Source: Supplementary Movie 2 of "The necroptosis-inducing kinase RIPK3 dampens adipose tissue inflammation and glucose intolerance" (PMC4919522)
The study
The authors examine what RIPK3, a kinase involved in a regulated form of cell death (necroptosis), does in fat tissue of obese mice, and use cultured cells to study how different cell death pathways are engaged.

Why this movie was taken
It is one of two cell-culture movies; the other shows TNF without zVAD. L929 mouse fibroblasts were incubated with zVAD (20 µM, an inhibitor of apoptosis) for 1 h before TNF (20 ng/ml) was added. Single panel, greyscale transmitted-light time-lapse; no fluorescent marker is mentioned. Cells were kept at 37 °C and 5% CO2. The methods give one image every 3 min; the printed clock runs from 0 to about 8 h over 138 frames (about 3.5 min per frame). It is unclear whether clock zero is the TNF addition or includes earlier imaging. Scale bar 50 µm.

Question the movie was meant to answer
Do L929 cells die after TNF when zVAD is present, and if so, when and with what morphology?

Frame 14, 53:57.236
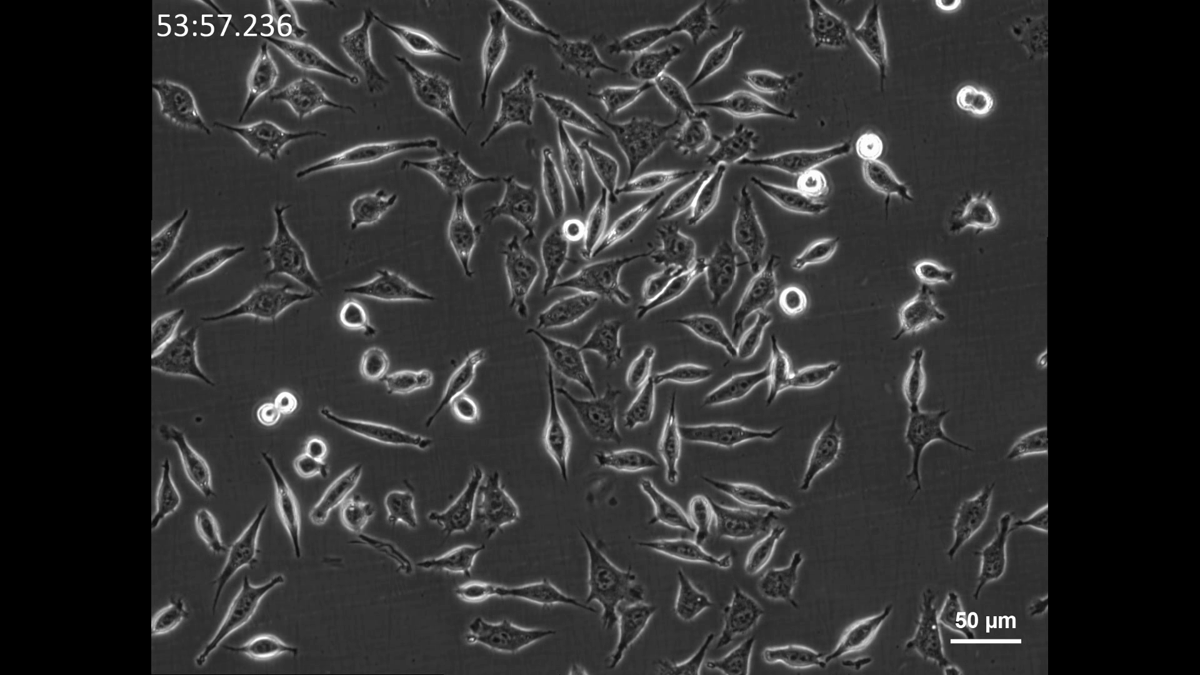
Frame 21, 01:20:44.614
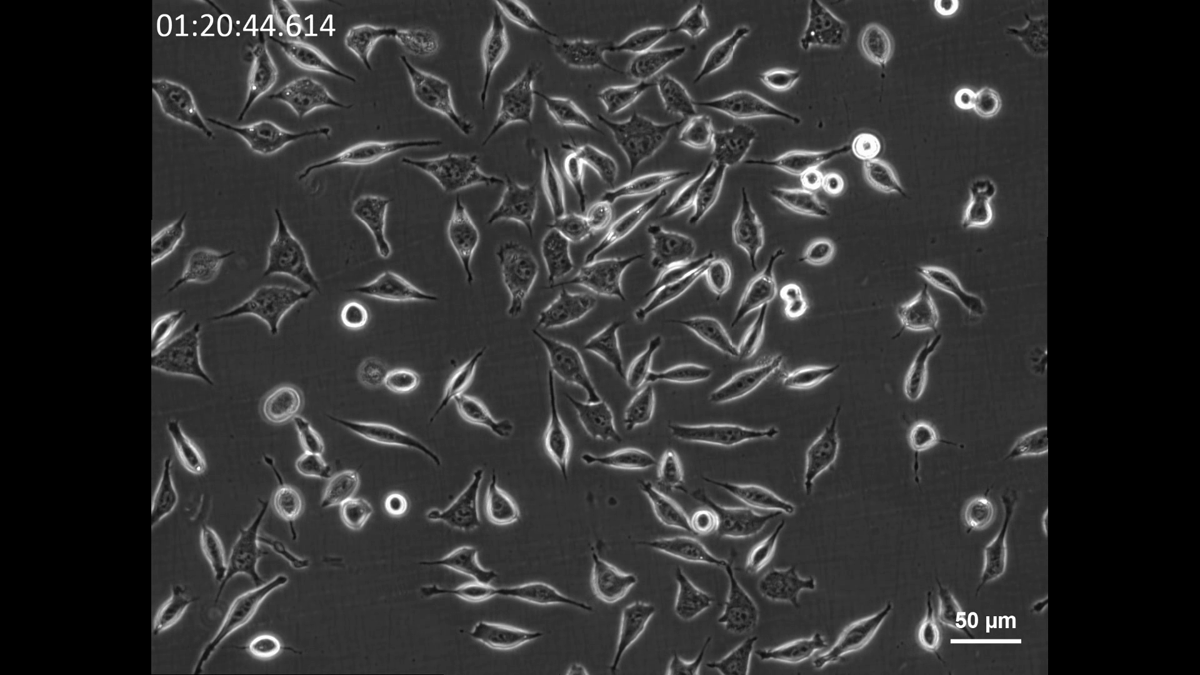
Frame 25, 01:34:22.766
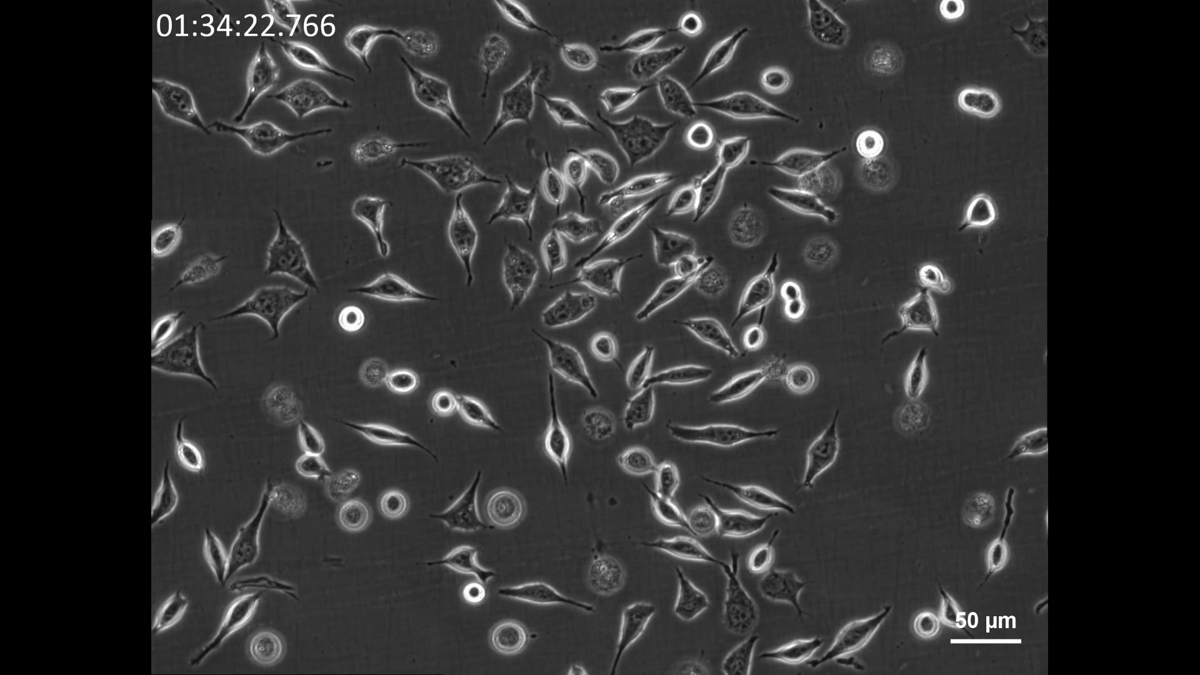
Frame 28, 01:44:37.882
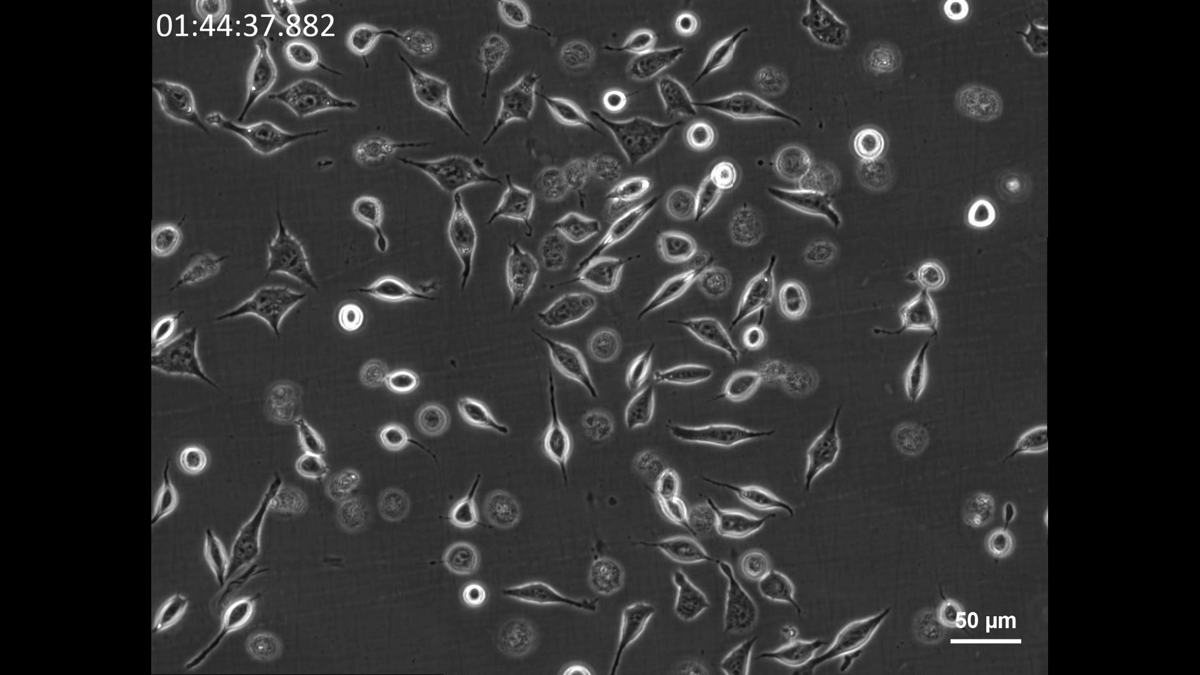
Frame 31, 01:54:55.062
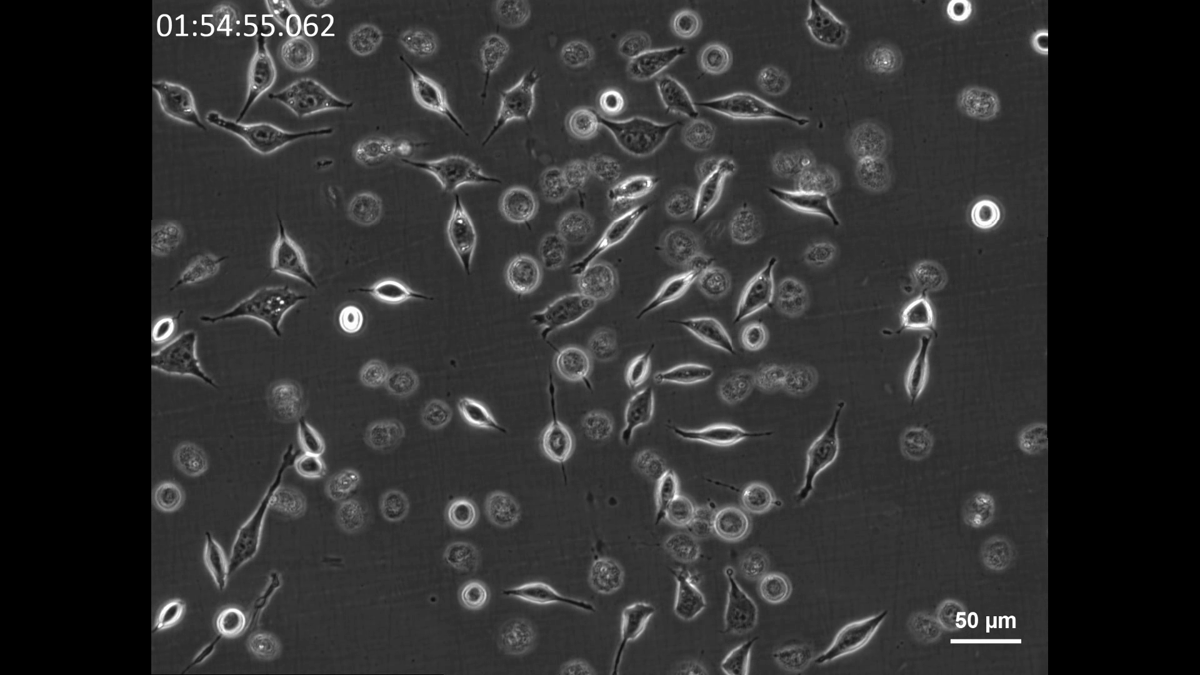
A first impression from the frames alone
Recently cleaved doublets collapse into single bodies just before lysing. Seen: one dense-group doublet is two-lobed in frames 16 to 21 and one ghost by frame 24. A second, to its right, is two-lobed in frames 21 to 25, a single ringed oval in 28 and one ghost in 31. The notes add two more. The ghost of the second doublet is large and later seems to hold two dark compartments, which may be two nuclei. Inference: swelling or loss of cortical tension may reopen an uncut bridge, so the pair ruptures as one compartment. Doublets seen since the start stay as two ghosts, consistent with a completed cut. Death and cytokinesis would then interact, with daughters sharing pores and cytosol.

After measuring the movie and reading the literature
Newly divided cells merge back before bursting
In mouse cells dying after TNF, 6 of 12 cell divisions that could be followed in two movies went backwards, the two daughters rounding into what looks like one body 21 to 38 minutes after the furrow formed, and 5 of these 6 burst as one soon afterwards while the sixth was still intact when the movie ended.

What cannot be tested comes first. No untreated movie exists, and phase contrast shows neither membranes nor cytosol. The finding is about shape; its cause is inferred.

A dividing cell first pinches into two lobes, which stay joined by a narrow bridge until abscission. In these movies some pairs go backwards: the waist opens, the body rounds up, and it bursts as one. Of 12 divisions whose furrow and outcome could be scored, 6 did this: 4 of 5 with TNF+zVAD and 2 of 7 with TNF alone. Five of the six became one ghost 2-5 frames after reopening began; the sixth was one round body when the movie ended. Reopening came 21-38 minutes after furrowing. Three of the reader's cases are confirmed. The dense-group one is ambiguous, because two discs may overlap.

Simple stacking is unlikely. In four pairs the aspect ratio falls to about 1.05 while area stays at 0.9-1.15 of the doublet's; stacked lobes should halve it. The other two could be followed only part of the way before lysis.

The best explanation is that the dying process opens an uncut furrow. All six pairs dim and show a larger dark core before reopening. But the tests of swelling as the cause are mixed. Area rises clearly in only 2 of 6. The late pair merged while bright. The counter-case (furrow 34) grew 44% in area and still died as two lobes. Dimming also occurs in a pair that spread without merging. Swelling is therefore not shown to be sufficient, and the reader's proposed mechanism remains open. The age idea also fails as a rule: one pair lysed unmerged at 12 frames, another merged at 16. After the fact, still-rounded pairs merged in 6 of 7 and pairs with a spread daughter in 0 of 5; this needs a fresh data set.

The main rival is ordinary cytokinesis failure with death coincidental. Prompt lysis in five of six, and five of seven TNF-only divisions not regressing, count against it, but only an untreated control could settle it.

The paper describes only necroptotic morphology; Supplementary Figs 6 and 7 show stills, blots and viability. The nearest paper opened found that RIPK1 inhibition does not disturb cytokinesis in L929 cells, a different question. Another shows bridged ES-cell sisters exchange cytoplasm. The searches made found no report of furrow reopening before lysis in necroptosis. Deciding tests: an untreated control, cytosol photoactivated in one daughter, a membrane marker, and MLKL loss.

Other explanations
1. Ordinary cytokinesis failure, caused by treatment or imaging or spontaneous, with death coincidental: 22%. For: no untreated movie; F merged while bright and not dead; E shows swelling alone does not reopen a pair. Against: 5 of 6 lysed within 2-5 frames of reopening; in the TNF-only movie 5 of 7 divisions did not regress. zVAD is not required, because G and H lack it.
2. Separate daughters overlapping, stacked or with fused halos: 8% for the six, likely for the dense-group example. Against: in C, D, F and H one smooth outline with area not halved; the internal boundary fades stepwise. B and G rest more on eye.
3. Fusion of two fully separated cells during death: 6%. Against: several touching ghosts stay distinct. No bridge marker excludes it.
4. Two membranes survive inside one round outline: 4%. Phase contrast cannot exclude it.

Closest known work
PMC5833749 (opened by keyword), nearest: L929 cells, TNF necroptosis and cytokinesis in one study; tozasertib blocks both, RIPK1 inhibitors do not disturb cytokinesis, and the authors call the processes not interrelated. Same: cell line and topics. Differs: asks whether inhibitors impair cytokinesis, not what death does to a cell already dividing.
PMC7594744 (opened by keyword): FRAP shows mouse ES sisters exchange cytoplasm through bridges. Same: continuity before abscission. Differs: no death, no reopening.
PMC5752838 and PMC10928192: search openings only, not opened; membrane changes in programmed death, and TNF single-cell heterogeneity.
Left as new: furrow reopening in pairs that then lyse as one during TNF-induced death. Furrow regression itself is well known (established knowledge).

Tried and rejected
Corrected from the first version: it said 5 clear pairs and 4 of 5 lysed; the listed pairs are 6, of which 5 lysed. It gave merge-to-ghost as 1-4 frames; from reopening onset it is 2-5. The first doublet detector returned nothing; rebuilt, checked on visible doublets, run on both movies. Many TNF-only hits were touching unrelated cells, at the edge, under the clock, in clusters or without outcome by the last frame and were not scored; divisions in crowded areas may be missed. Most round cells screened for missed divisions were single cells dying. Low-threshold segmentation failed for pairs near neighbours or the clock; masked higher thresholds replaced it. Segmentation of J after frame 68 and G at 26 in a check is invalid. The Fisher test in a check used miscoded groups and is discarded. Lysis synchrony: three two-bodied pairs (E, J, K) become ghosts within about one frame of each other and (310,128) within about two, but the baseline (1 of 28 pairs, 8 roughly read times) is illustrative, so no claim is made. Jumps in frame difference at 6, 9 and 21 do not explain events spread over both movies.

